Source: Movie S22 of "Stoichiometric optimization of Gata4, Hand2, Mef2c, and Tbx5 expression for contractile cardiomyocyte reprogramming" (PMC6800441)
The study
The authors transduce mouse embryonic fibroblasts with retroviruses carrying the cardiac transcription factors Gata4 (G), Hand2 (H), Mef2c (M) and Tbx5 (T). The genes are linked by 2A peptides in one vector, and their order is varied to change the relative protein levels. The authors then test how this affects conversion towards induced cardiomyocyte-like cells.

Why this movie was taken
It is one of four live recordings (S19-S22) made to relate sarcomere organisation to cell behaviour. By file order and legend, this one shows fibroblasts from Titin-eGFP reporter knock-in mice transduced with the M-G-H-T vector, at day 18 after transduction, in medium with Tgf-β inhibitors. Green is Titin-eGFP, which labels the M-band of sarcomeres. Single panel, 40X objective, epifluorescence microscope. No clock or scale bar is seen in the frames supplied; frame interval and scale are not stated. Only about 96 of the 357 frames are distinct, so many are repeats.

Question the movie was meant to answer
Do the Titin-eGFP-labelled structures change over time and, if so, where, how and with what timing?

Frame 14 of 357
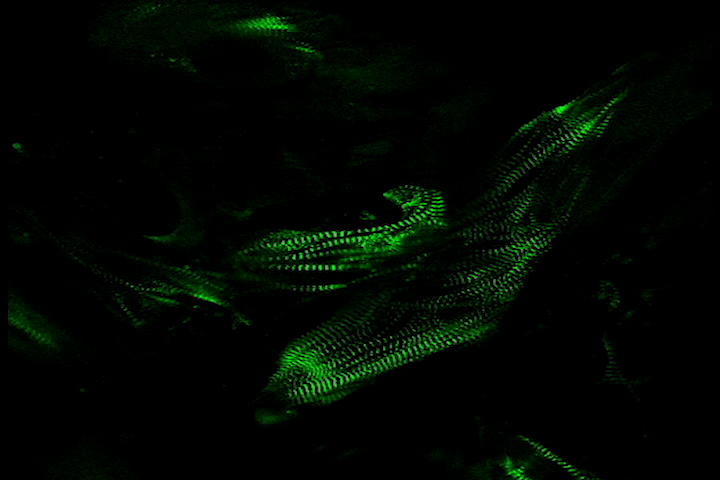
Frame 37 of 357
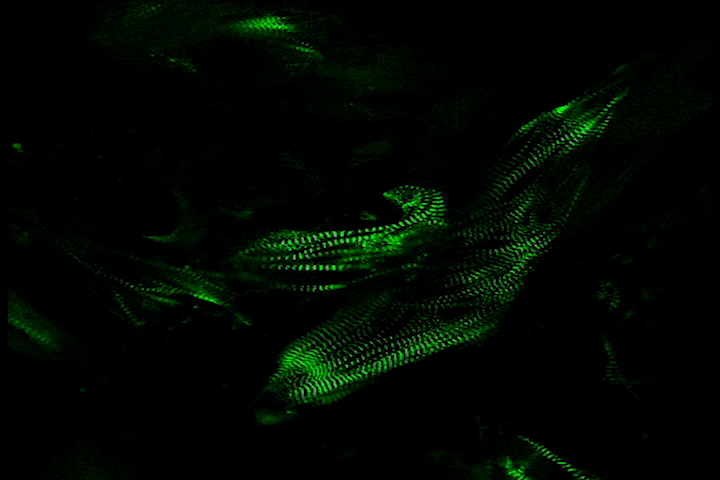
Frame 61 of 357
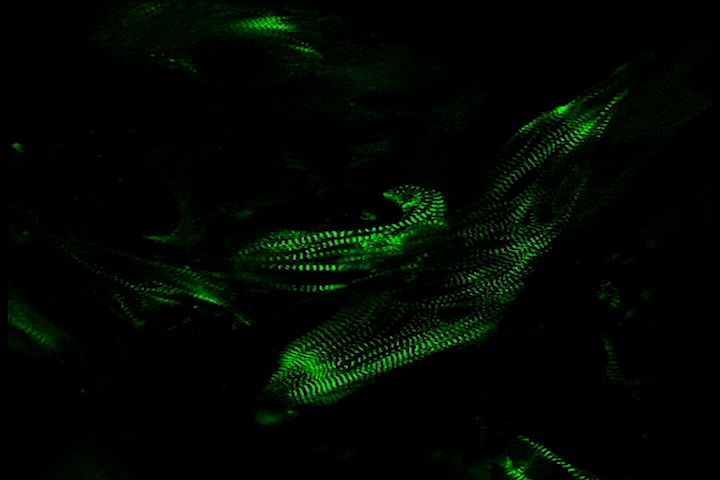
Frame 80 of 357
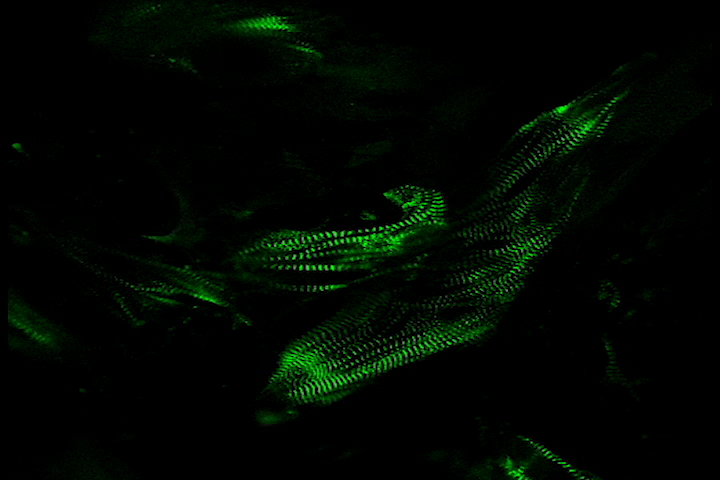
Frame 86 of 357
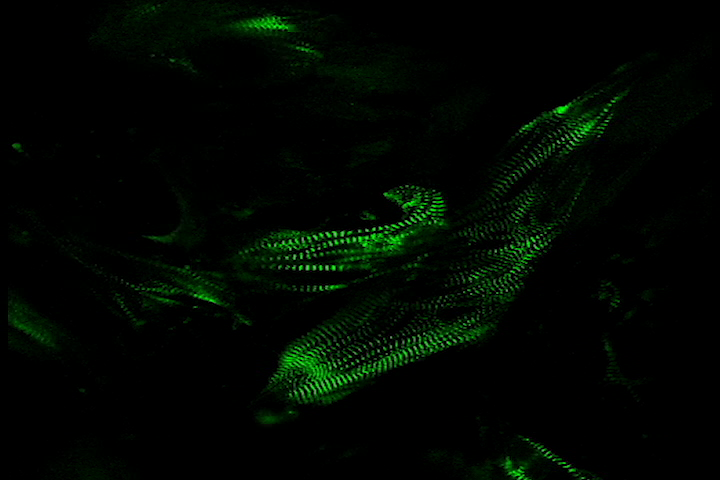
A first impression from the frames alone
The same local distortion patterns return at separate twitches. The arm's base shows nearly the same displacement at frames 14, 80 and 164. The arm's mid-stretch shows similar patterns at 50 and 74, and the middle at 146 and 157, with recovery between. Frame 176 disturbs the same middle patch in a related but different pattern. Recurrence suggests persistent weak or strong sarcomeres, or fixed activation sites, and not random yielding. Work on human stem-cell-derived cardiomyocytes describes competition between sarcomeres, so whether winners and losers are fixed or random is a real question here.

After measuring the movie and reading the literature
Recurring local distortions are a line-scan imaging artefact
The same-looking local distortions do return in this beating cell, but they are best explained by a microscope that appears to draw each picture row by row, so each twitch shows only in the rows being drawn at that moment, and similar patterns return when a twitch happens to fall on the same rows again.

The test this claim most needs, per-sarcomere length change over many complete twitches, cannot be run here: no image shows a whole twitch.

The large cell is really beating and the first reader's matches are accurate. The arm base looks alike in frames 14, 80 and 164, mid-stretch in 50 and 74, the middle in 146 and 157 (5 of 5 pairs, r 0.64-0.84), with a looser match at 176 (0.40). These are separate recordings, although the file holds only 30 distinct images played twice.

The inference of persistently weak or strong sarcomeres does not follow. Each disturbance is a band about 20-25 image rows high whose position changes between images. The cell and its myofibrils run obliquely, yet 79 of 95 elongated disturbances lie within 15 degrees of horizontal, and 396 of 450 over four movies of different cells. Simulated fixed sites along fibres gave 0 of 89, and still 0 of 81 after compression and field mixing; a simulated smooth contraction captured row by row gave 109 of 115. Left and right parts of the cell at the same rows are disturbed together (r 0.42, null 95% 0.14), whereas at the offset expected along the myofibrils r is about -0.2.

This is how a beating cell looks when rows are captured in sequence and an image takes longer than a twitch. The simulated contraction, with no weak sites, also produced strongly recurring local patterns (r 0.93-0.99). Frames 14, 80 and 164 look alike because a twitch fell near row 182 in each.

Evidence against: 10 of 95 patches have fibre-like angles; beats show no common rhythm across images (simulated jittered beats also fail); several distant strip pairs are uncorrelated at the same row, notably in S21. The rest of the cell fails to recur for 14/80/164 (-0.42 to -0.13) but does for 50/74 (0.69), so that test does not decide. Row-matched pairs are mostly less alike than simulated ones, so neither beat-to-beat variation nor a fixed component is excluded.

Seen: horizontal, row-locked bands in four of four movies. Inferred: a scanning instrument; the legend says epifluorescence and Methods name a confocal for fixed cells.

The passages read and all four main figures make no claim about recurrence. In-frame distortion in cardiac scanning microscopy is known (PMC4428079), and sarcomere heterogeneity has been measured properly in human cells and found largely stochastic (PMC13574337). Local twitch patterns in S19-S22 should not be read as sarcomere mechanics.

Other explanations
1. Fixed weak or strong sarcomeres or activation sites: about 3% as cause of the visible recurrence. For: 5 of 5 named pairs alike; 50/74 also match in the rest of the cell (0.69); 10 of 95 fibre-like patches. Against: 79 of 95 patches horizontal, simulated fibre-aligned sites give 0 of 89; hits are spread over rows 124-384 (0.11-0.27 of images); a simulation without weak sites recurs as strongly. It could exist beneath the artefact; not testable here.
2. Random yielding of sarcomeres: about 1% as cause of the bands. For: row-matched pairs are less alike than in most simulated runs. Against: same horizontality; noise, half-period aliasing and row mismatch also lower r.
3. Biological contraction wave: about 1%. It would need to be horizontal in the image in 4 of 4 fields.
4. Loop, blends, interlacing, compression, drift: real (drift about 0.7 px) but not the cause; named frames are unique and unblended, and compression plus field mixing leaves fixed sites oblique (0 of 81 horizontal).

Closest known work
PMC4428079 (opened), nearest: review of in-frame motion distortion when laser-scanning microscopes image the heart point by point. Same mechanism; differs in being in vivo heart. Nothing new is left beyond a warning about S19-S22.
PMC13574337 (opened): human iPSC cardiomyocytes, high-speed tracking of individual sarcomeres; heterogeneity spans static to stochastic, largely stochastic. Answers the first reader's biological question with adequate sampling; this movie cannot.
PMC13289718 (abstract only): rolling-shutter distortion in scanning instruments. Same mechanism, generic.
PMC6485312 (abstract only): SarcTrack tool; no overlap in finding.

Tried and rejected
Optical flow: aliases near half a sarcomere period, so residuals were used. Straight kymographs: single-image shifts visible, too few sarcomeres per line for gap vectors. Cross-image beat periodogram: not significant, and not sensitive to jittered beats. Bent cell against large cell at the same rows: r = -0.01 at lag 0, so no stage jolt or whole-row readout fault; yet 20 of 21 patches in the bent cell are horizontal too, as expected if it beats or is pulled at other times. Left and top cells gave 0 of 30 images with events. The rest-of-cell test is inconclusive across the three groups and no longer used as support. The refuting test proposed by the first reader (per-sarcomere gap changes over many twitches) cannot be run: no twitch is sampled over the whole cell.

